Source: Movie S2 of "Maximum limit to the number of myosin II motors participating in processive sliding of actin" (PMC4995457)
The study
The authors use an in vitro motility assay with purified chicken pectoralis muscle proteins. They vary the surface density of heavy meromyosin (HMM, a myosin II fragment) and the ATP concentration, and measure actin filament length and velocity.

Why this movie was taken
It shows one condition of the density series, probably a low density (25 µg/ml HMM solution) with 2 mM ATP. HMM is fixed to nitrocellulose-coated glass and is not visible. Actin filaments are labelled with TRITC-phalloidin and appear white on a dark background. The solution contains 0.5% methyl cellulose; the assay is at 30 °C, and slides were incubated for 5 min after ATP addition before filming. Single greyscale fluorescence panel, 60X objective, 200 frames, acquired at 20 frames per second (50 ms apart). No scale bar or clock is printed.

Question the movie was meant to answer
How do actin filaments behave on this HMM surface with ATP present, and how long are they?

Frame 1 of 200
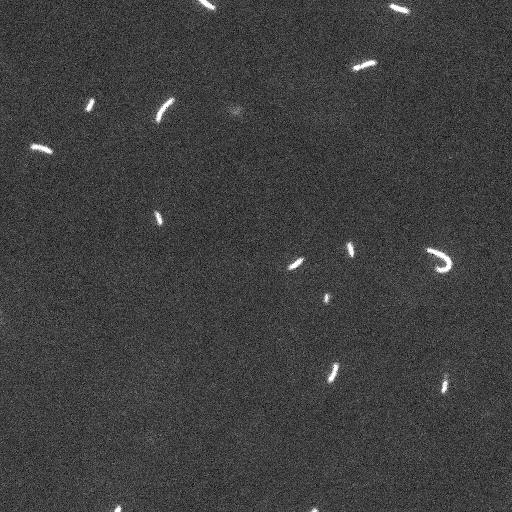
Here, motor and track have been taken out of muscle and reduced to two proteins. Heavy meromyosin, the two-headed fragment of myosin II, is fixed to the glass and unlabelled, while actin filaments lie over it, stabilised and made fluorescent by TRITC-phalloidin. Each head binds ATP, lets go of actin, hydrolyses the ATP, rebinds and strokes as phosphate leaves. Because the heads are anchored, the filament should slide, pointed end leading. Skeletal heads spend little of each cycle attached, so a filament needs several within reach to move continuously; methyl cellulose helps by keeping detached filaments near the surface. The experiment asks how head density affects filament speed and length, since heads pulling unevenly on one filament could also bend or break it.

About fifteen filaments, all or partly in view, are sparse and point in many directions, as expected without any shared alignment. Most are short rods, and one hooked filament is several times longer than the shortest. Their sharp focus places them at the surface, whereas one diffuse spot is probably actin above it. The tight hook may record a path bent by motors, or thermal bending. ATP has already acted for five minutes, so these lengths are not the starting ones, and one frame cannot show sliding.

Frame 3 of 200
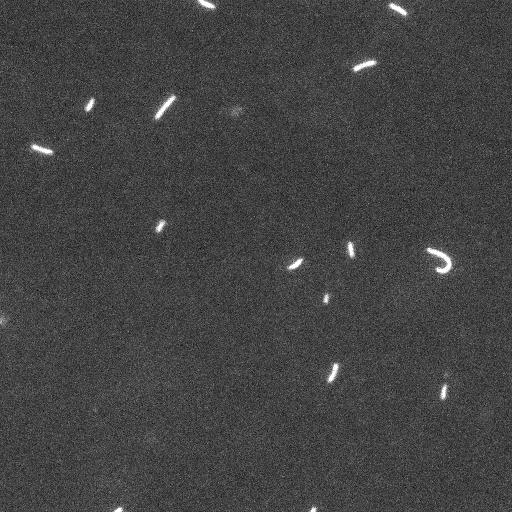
Only a few filaments are moving in these 100 ms, and they do not all move alike. The short filament nearest the hook's side of the lower field advances along its own axis in two similar steps, as expected if heads are pulling it. The faint spot behind it stays put, so nothing shows that it was cut off. Another short filament, alone left of centre, shifts nearly half its length and then swings to a new orientation. With few heads in reach, it probably pivots on one contact or diffuses near the surface, though a steered leading end is possible.

Two slightly curved filaments straighten while hardly advancing, which fits thermal bending of segments not fully held by heads. The hook keeps its shape. Such tight curvature should spring open in a free filament, so surface contacts probably pin it, perhaps through damaged heads that bind without cycling. Most others stay in place, and none visibly breaks.

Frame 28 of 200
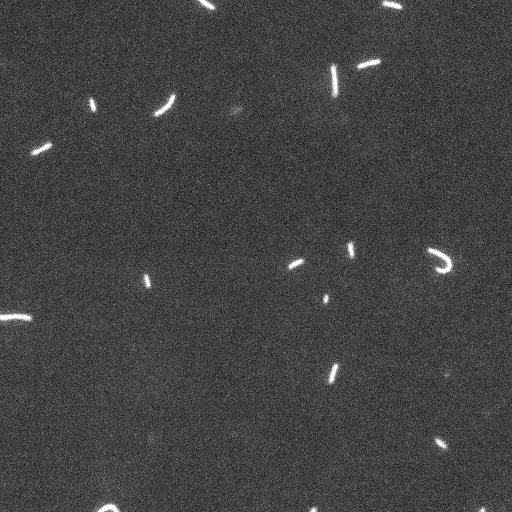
The motors now show clear, sustained sliding, though only in a minority of filaments. One longer filament enters at the upper edge and glides lengthwise at a steady pace, covering about two and a half of its own lengths in a second while its body follows the leading end. Its length probably keeps several heads within reach. A second enters from the left more slowly; its blurred leading tip sharpens later, as if a free end swung about until heads caught it.

The lone short filament turns but keeps travelling the same general way, so steering of its leading end now fits better than pivoting or diffusion alone. The short filament below the hook runs away from it, stops for about a tenth of a second while it swings round, and by the end is running back. Heads probably let go of most of it, then caught its leading end again in a new direction.

Two filaments at the left rotate without advancing. One turns by about 45 degrees and keeps its new angle, so its free end was probably caught by a further contact. The curved filament between them and the centre, straight a moment ago, bends the opposite way. At 2 mM ATP a cycling head should release within milliseconds, so a persistent pivot suggests a damaged, non-cycling head. The hook remains pinned, and no filament visibly breaks.

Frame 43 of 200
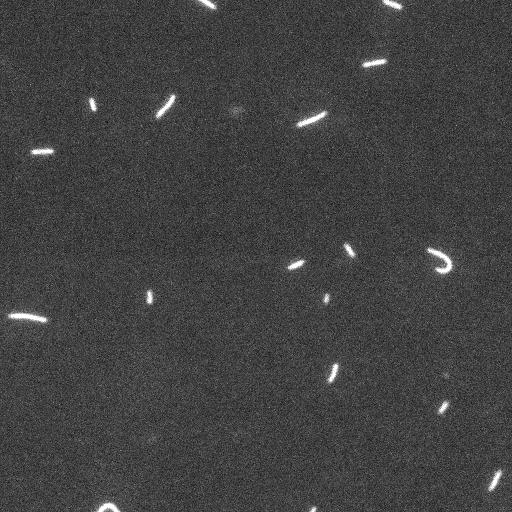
The motors keep sliding a minority of filaments, but the motion is now stop-and-go. The filament that entered from the top is the smoothest: over 750 ms it glides about one and a half lengths, its leading end bending through a curve that the rest retraces. Successive heads probably catch the thermally wandering tip and set the path.

The filament at the left edge corrects my reading of slow sliding: it almost stalls, then jumps forward at nearly the smooth glider's speed. A long-lived attachment probably held it until it let go, although a temporary shortage of pulling heads is possible. The lone short filament also advances, pauses and advances again. The short one below the hook turns and runs about two lengths, so heads have re-engaged it, and another glides in at the lower edge.

A filament near the centre swings one way and back without advancing, as thermal motion about one contact would produce. The hook stays pinned, and no filament visibly breaks.

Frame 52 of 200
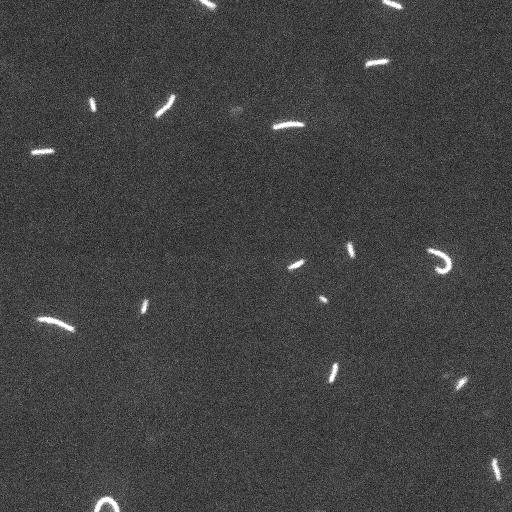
Motor pulling is now settled enough in two longer filaments for them to glide without a visible stall. Over 450 ms the smooth glider and the filament released at the left edge each advance about three-quarters of their length. The short filament below the hook covers nearly two of its own lengths, a similar distance or slightly more. Once engaged, a short filament therefore runs as fast as a long one; length may matter more for staying engaged. The lone short filament supports this, pausing before advancing about two-thirds of a length.

Elsewhere heads or other contacts hold without propelling: the smallest central filament swings widely in place, and one at lower right turns, creeps half a length and then stalls.

At the lower edge, a tightly arched filament bulges further into view. Heads may be pushing its rear against a pinned front, the kind of buckling that could break actin, but thermal bending of a slack loop is possible. No break is visible.

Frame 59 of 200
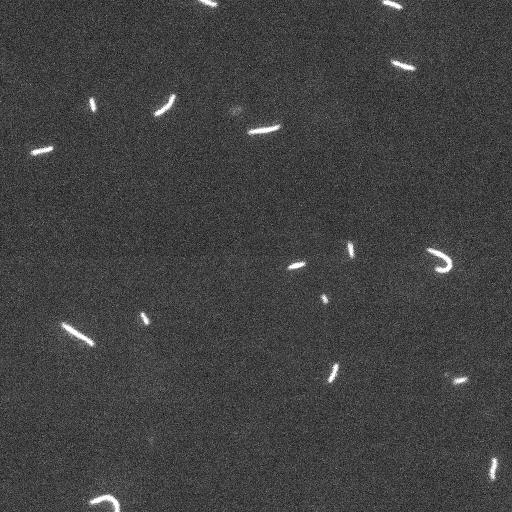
The motors now slide three well-engaged filaments of different lengths at about the same speed. In 350 ms the smooth glider, the filament released at the left edge and a shorter one at upper right each cover about the same distance. That is two-thirds to three-quarters of a length for the longer two, but a full length for the shorter. If attached heads detach at the same rate along any filament, that rate, not their number, could limit speed, though one brief agreement is weak evidence. The upper-right filament had only crept since the film began, about half a length in two and a half seconds, so its sudden run means that a long hold has let go or that more active heads have caught it. Its leading end curves and its body follows, as head-by-head capture predicts. The lone short filament travels only about half as far while turning, probably with fewer heads in reach.

At the lower edge, the arched filament opens as one end swings into view while the other limb still runs out of the field. This weakens my buckling idea, because elastic recoil of a released end or motor steering also fits.

Both short filaments at lower right rock near one end without advancing. The hook stays pinned, and no filament visibly breaks.

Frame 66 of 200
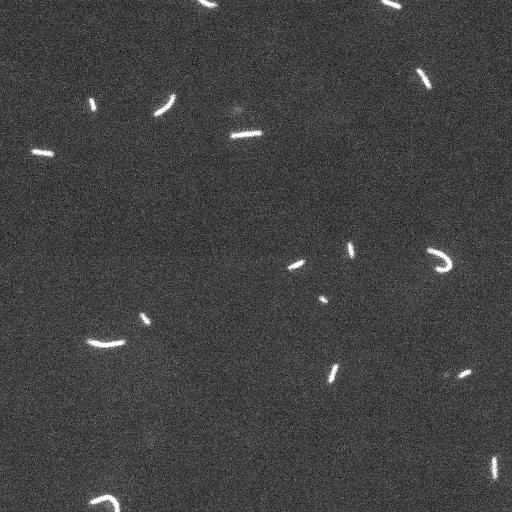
The motors now drive filaments of similar length at different speeds, so speed depends on more than length. Over 350 ms the filament released at the left edge covers about four-fifths of its length, bowing as its leading end turns and its rear follows. The smooth glider covers only about half a length and slows towards the end. The slowing probably reflects the local surface: a few slow-releasing heads could add drag, or fewer active heads may lie within reach. The shorter filament at upper right still advances about one full length while turning, so length is not the obvious limit.

The lone short filament, which had run in bursts since the start, stops and now only swings in place. A lasting contact probably holds it where too few active heads can pull it free.

The arched filament at the lower edge stops opening and keeps its tight bend, like the hook, so surface contacts probably hold it against its elasticity. The smallest central filament and one near the left edge swing in place. A short one at lower right swings and shifts about half a length, leaving the faint spot behind. No filament visibly breaks.

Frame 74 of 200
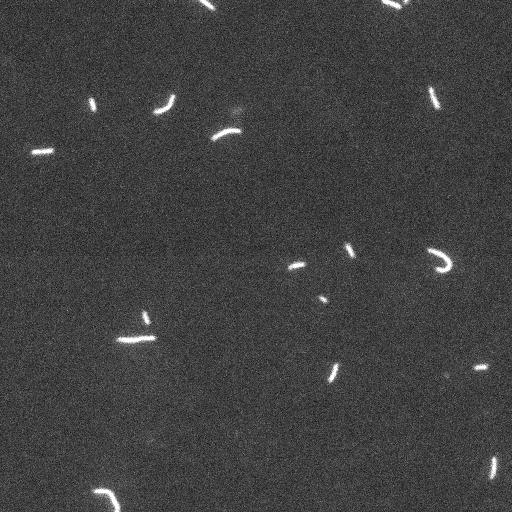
Motor pulling on one filament now changes within a few tenths of a second, so the limit lies in the local contacts rather than in the filament. The longer filament released at the left edge covers most of its 400 ms advance of about three-quarters of a length in the first half, then slows to a fraction of its earlier speed, with a slight wave along its body. Slow-releasing heads probably hold its front. It slows as its tip passes close to a pivoting short filament, so interference is possible, but no contact is visible.

The other longer glider moves steadily, curving as its leading end turns, at about the same speed as the shorter one at upper right. The short filament at lower right, swinging before, now slides just over one length, so heads have re-engaged it.

The arched filament at the lower edge is opening again, so its hold was less lasting than I suggested. Elastic recoil could drive this. The hook stays pinned, and no filament visibly breaks.

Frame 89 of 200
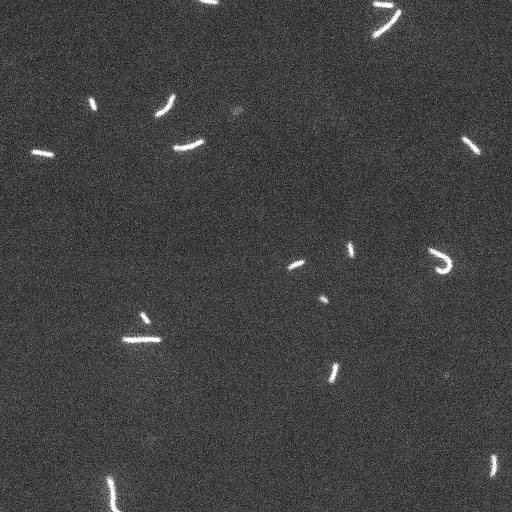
The motors go on propelling some filaments while others lose drive. The longer filament that had slowed now creeps only about a sixth of its length in 750 ms, and its slight wave flattens instead of growing. Active heads pushing against a held front should increase buckling, so this weakens my front-only explanation; contacts along its length, or too few active heads, fit as well. The smooth glider advances just over one length, mostly in the first 500 ms, then nearly stops as its leading end turns. The shorter upper-right filament covers about two and a half lengths and travels farther, while the lower-right short one slides out of view.

At the top right, a new filament glides in past a slower one. They briefly form an angled shape but were already separate, so this is no break.

The arched filament swings open and its visible part straightens, favouring elastic recoil of a freed end, with a hold probably remaining beyond the edge. The hook stays pinned.

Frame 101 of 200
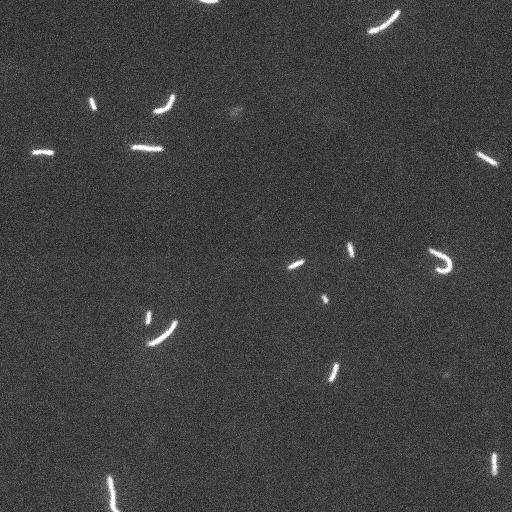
The motors regain their drive on two filaments that had stopped, so both stalls were reversible. The longer filament hardly advances for about 300 ms and bends only slightly. Then, over the next 300 ms, its front and rear move together by about half a length while its leading end curves upward. The smooth glider, now heading for the left edge, recovers sooner: it sets off within about 100 ms, sprints, then eases to a moderate pace, covering about one and a third lengths in the 600 ms. For the last 300 ms the two move at about the same speed. Release of a few long-lived contacts is the simplest reading, though active heads may have come back within reach. The pivoting short filament is still beside the longer one, which weakens my interference idea.

Near the right edge, the shorter filament that had run from upper right falls to about half the smooth glider's speed and pauses briefly while turning, so drag or head supply probably varies locally. The long filament that glided in at the top right has stalled as well. Both of its ends stay nearly fixed and it keeps its curve, which fits contacts at more than one place. The hook stays pinned, the lower-edge filament is unchanged, and no break is visible.

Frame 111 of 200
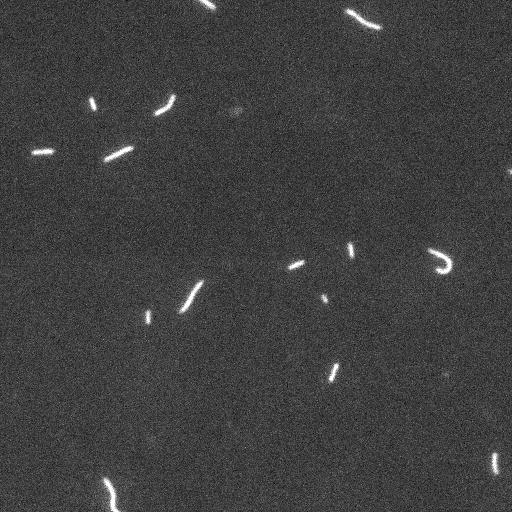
The motors are driving the restarted filament at its fastest clear pace since the stall. Over 500 ms it covers about 1.3 lengths without pausing, its body nearly straight and the pivoting short filament left behind. A long-lived hold that lets go completely explains this best, though the filament may also have reached more active heads. It no longer matches the smooth glider, now at the left (the left glider), but travels about half as far again. The left glider advances only about one length, its leading end turning and its body following before it straightens.

The long top-right filament has also escaped its hold. Its front turns through a bend while its rear follows the original contour, so it slides roughly three-quarters of a length. Several stopped filaments have now moved off again, which suggests that holds on this surface are often temporary.

The short filament at the right recovers from its pause and exits at about the left glider's average speed. The hook and several short filaments stay held, and none visibly breaks.

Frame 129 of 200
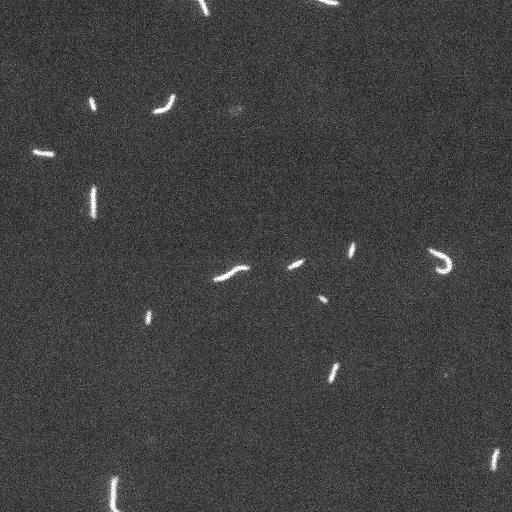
The motors keep all three longer free gliders moving, and their speeds have converged. Over 900 ms the restarted filament covers about 1.3 lengths and the left glider about two of its own shorter lengths, so the left one now travels slightly farther, reversing their earlier order. The top-right filament slides out at a similar pace. Such changing ranks suggest that local heads and drag, rather than fixed properties of each filament, set the momentary speed.

The restarted filament slows to about half its pace as its tip swings round, then picks up again. Front and rear slow together and the body follows the bend, so the whole filament probably felt more drag or weaker drive. The left glider turns more sharply overall but slows only briefly, so turning alone need not cost speed.

Both turn without breaking, perhaps because few heads pull at once. The lower-edge filament swings and flexes about a hold near the edge, as thermal motion would produce. Several short filaments rock in place, and the hook stays pinned.

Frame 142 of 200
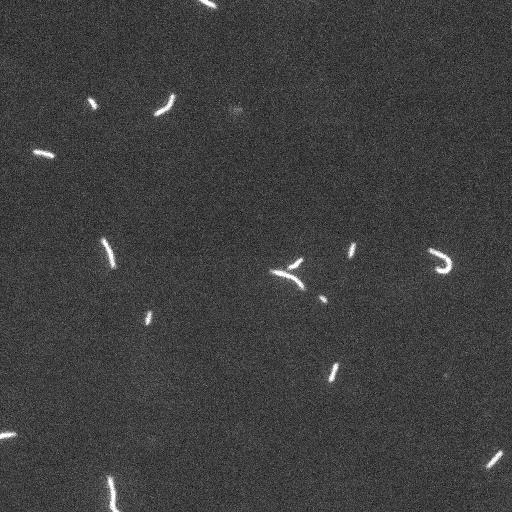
The motors carry the two longer gliders at nearly the same steady pace, so both probably have several cycling heads in reach and few long-lived holds. In 650 ms the restarted filament covers about one and a half lengths and the left glider about one and two-thirds of its shorter length. Both turn without slowing, which supports local drag, rather than turning itself, as the cause of the earlier slowdown.

The restarted filament also slides closely past a short filament that rocks in place, and neither is carried along or cut. Together they briefly look like a branch, but they approached as separate filaments. The glider keeps its speed, which further weakens interference between filaments as a cause of stalling. Its tip was already veering before the encounter, so heads probably steered it, though a nudge from its neighbour could have added to the turn.

A new filament enters at the left edge at roughly half the gliders' speed. Several short filaments only swing, the hook stays pinned, and none visibly breaks.

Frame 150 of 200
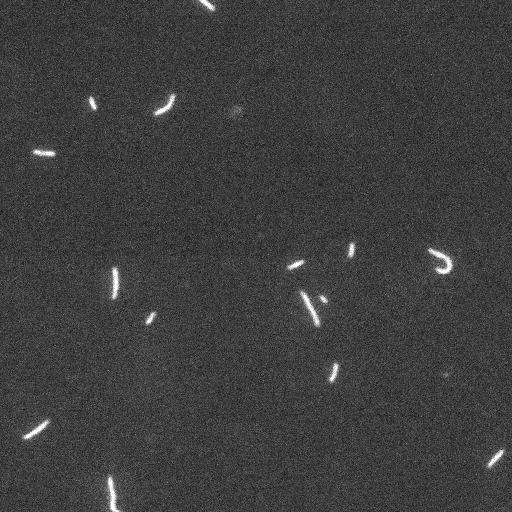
The motors now drive three longer filaments without a visible stall, so their pulling heads probably hand over fast enough to outrun any drag. In 400 ms the restarted filament and the left glider each slide about one of their own lengths, the restarted one somewhat farther because it is longer. In both, the rear ends up close to where the front began, so the whole filament moved along its own track. The restarted one straightens as its rear passes through the old bend, and it slides close by the smallest central filament without slowing.

The filament that entered at the left edge covers about 1.2 lengths, a speed between theirs, so the half-speed I reported did not last.

These are only three of about fifteen filaments. The hook is as long as the longest of them and yet stays put, and so does the curved filament near the top, which is only slightly shorter than the other two, so length alone does not secure sliding. Several short filaments rock in place, and none visibly breaks.

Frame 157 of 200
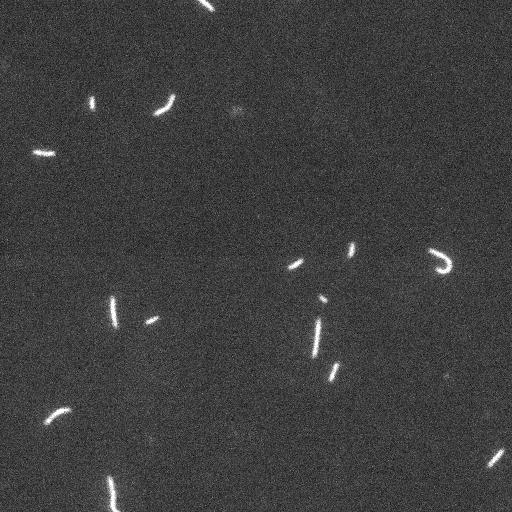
The motors keep the three longer gliders running without a stall, each apparently on its own track. Over 350 ms the restarted filament covers about 0.85 of its length and the left glider about 0.95 of its own, so their speeds are nearly equal although the left glider is about a fifth shorter. That would fit head detachment, rather than filament length, limiting speed once enough heads are engaged, but speeds on this surface have drifted together and apart before. In the restarted one the leading end swings round while the rear arrives close to where the front began, as heads catching the tip and passing the body along would predict.

The filament that entered at the left edge is now the slowest, moving about 0.85 of its shorter length. It slows for a time as its front bends, and its rear slows too, so drag or a local shortage of heads probably acts on the whole filament.

Beside the left glider, the short filament that stopped early in the film turns about its lower end within about 100 ms, without advancing, and then holds its new angle. Thermal motion about one lasting contact could swing it, but a second contact must have caught it to keep it there. The hook stays pinned, and none visibly breaks.

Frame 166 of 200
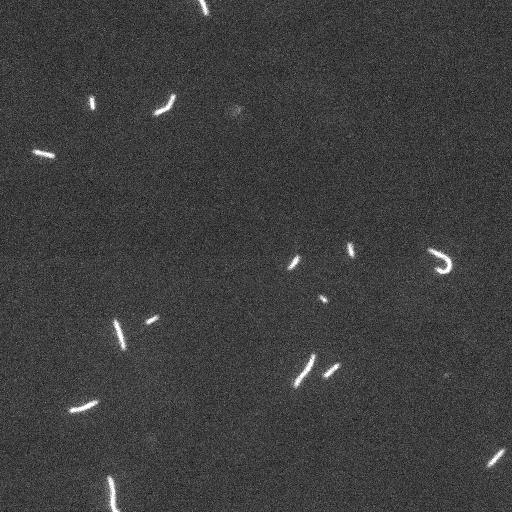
The motors keep the three longer filaments moving, but the left glider shows that a hold can form and clear within a fraction of a second. It advances for about 100 ms, then nearly stalls for about 150 ms with front and rear stopping together. As it moves off again its body bows for a moment, then straightens and runs at close to its earlier pace. A contact that let go fits the stall. The bow comes as the tip is already advancing, so it need not mark a held front; thermal bending or unevenly pulling heads would do. The stall leaves it at about three-quarters of a length in 450 ms, while the restarted filament and the left-edge filament each cover about one.

The restarted filament bends toward a new heading and its rear follows, passing close to a short filament with no visible contact. That short filament, which had kept nearly the same angle all film, turns by about 30 degrees just as the glider's tip goes by and keeps its new angle. The glider may have disturbed it, though others turn like this with nothing near. Two central short filaments and the one at the upper edge also swing without advancing, probably on lasting contacts. The hook stays pinned, and even the bowed filament does not visibly break.

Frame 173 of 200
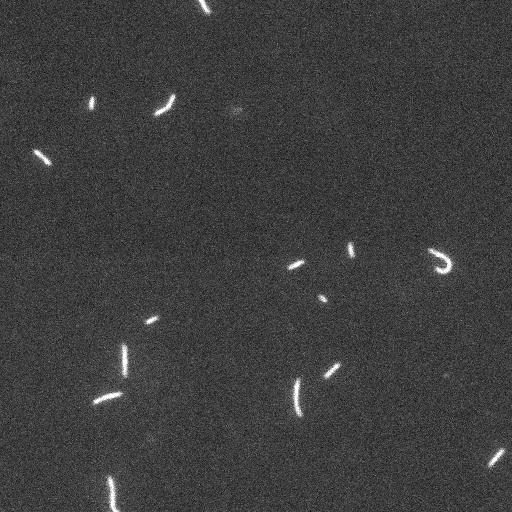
The motors bring all three longer filaments back to nearly equal speeds, as expected when no lasting hold interrupts them. In 350 ms the left glider and the left-edge filament each slide almost nine-tenths of a length, and the restarted filament about three-quarters of its longer body, which is a similar distance. In the restarted one, heads probably catch the swinging tip on a new heading, and its rear arrives near where the front began.

The left glider bows again midway and then straightens, this time without slowing. Its tip veers and the body follows, so a bow alone does not show a held front; last time the stall was the better evidence. Its course now converges with the left-edge filament's, but a gap remains between them.

The short filament near the left edge and the upper-left one of the central group each swing about one nearly fixed end, probably a single lasting contact with thermal motion turning the rest. The hook stays pinned, and none visibly breaks.

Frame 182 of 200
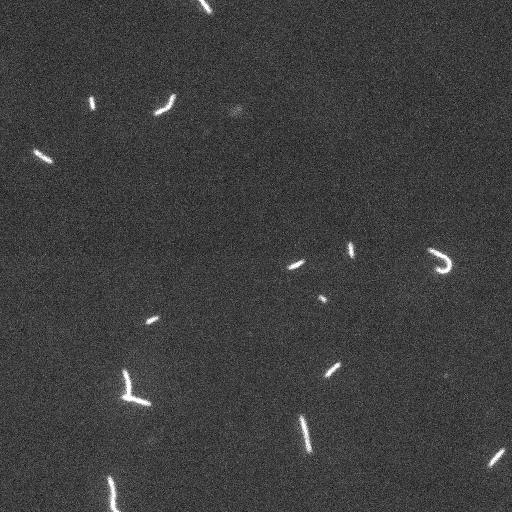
The motors have brought two gliding filaments together, and the encounter does not visibly stop the one being met. The left-edge filament slides about one length in 450 ms: it is slow for the first 100 ms, then speeds up and keeps its pace as the left glider's tip closes on its side. Its leading end turns before any visible contact, so heads probably steered it, and its body follows the turn. The pair ends in a branched shape, but they arrived separately, so this is neither a branch nor a break.

The left glider covers only about three-quarters of a length. It has slowed by roughly a quarter, partly before the meeting, which points to local drag or fewer active heads. It slows further once the tip touches, about 150 ms before the end, so the filament across its path may be starting to resist it, though this is too brief to be sure.

The restarted filament slides about one length and straightens, again the fastest. The hook stays pinned.

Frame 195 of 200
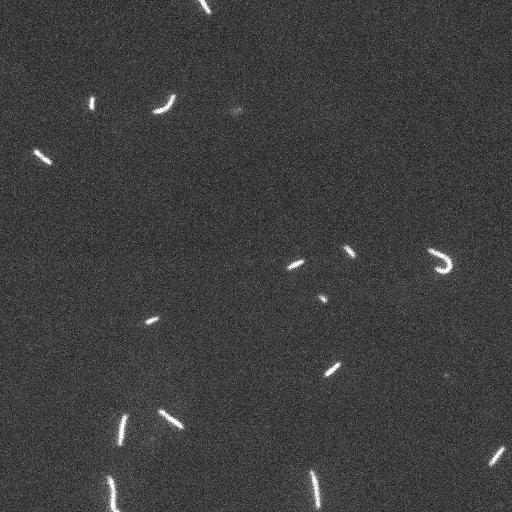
The motors slide the two filaments apart again, leaving both apparently intact, so the branched shape was a brief meeting of separate filaments. For the first 100 ms the left glider creeps at well under half its later pace while its tip sits against the other's side, then its rear. As that rear slides clear, after about 150 ms, the glider speeds up, straightens and moves on behind it, covering nearly one and a half lengths in 650 ms. This timing supports blocking by the neighbour, so I probably pushed interference aside too far; because slowing began before contact, a surface hold or few active heads may also have contributed.

The left-edge filament keeps its speed during contact, so the touch adds little drag, then turns and nearly stalls in the last 100 ms with nothing touching it, which points back to its surface contacts. The restarted filament slides about one and a half lengths and remains the fastest. One central short filament swings about its lower end, and the hook stays pinned.

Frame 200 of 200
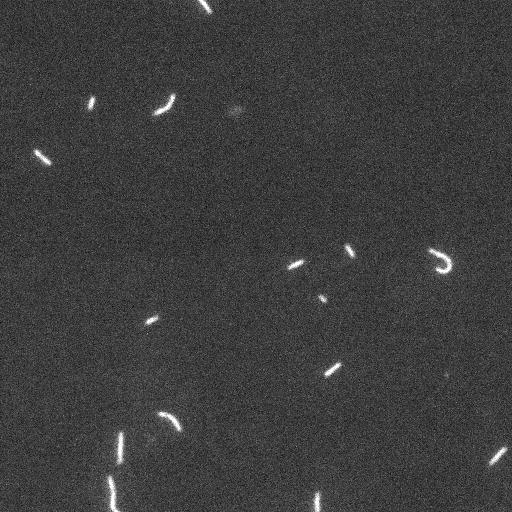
Motor drive and surface holds stay in balance to the end. In these last 250 ms the left glider, now clear of its neighbour, slides steadily for about 0.6 of a length. The restarted filament moves slightly farther as it leaves across the lower edge.

The left-edge filament is still stalled, and its body bows while its ends draw only slightly closer together. Active heads working against a contact that holds one end would produce this, but thermal bending of a loosely held filament fits too. It does not break. The upper-left short filament swings one way and back, and the hook stays pinned.

Over about ten seconds, then, a few filaments slide at changing speeds while most remain short and held in place, as expected if local contacts decide who moves. No filament visibly breaks, so any shortening by motors is either rare here or happened during the five minutes before filming. This clip alone cannot say which.

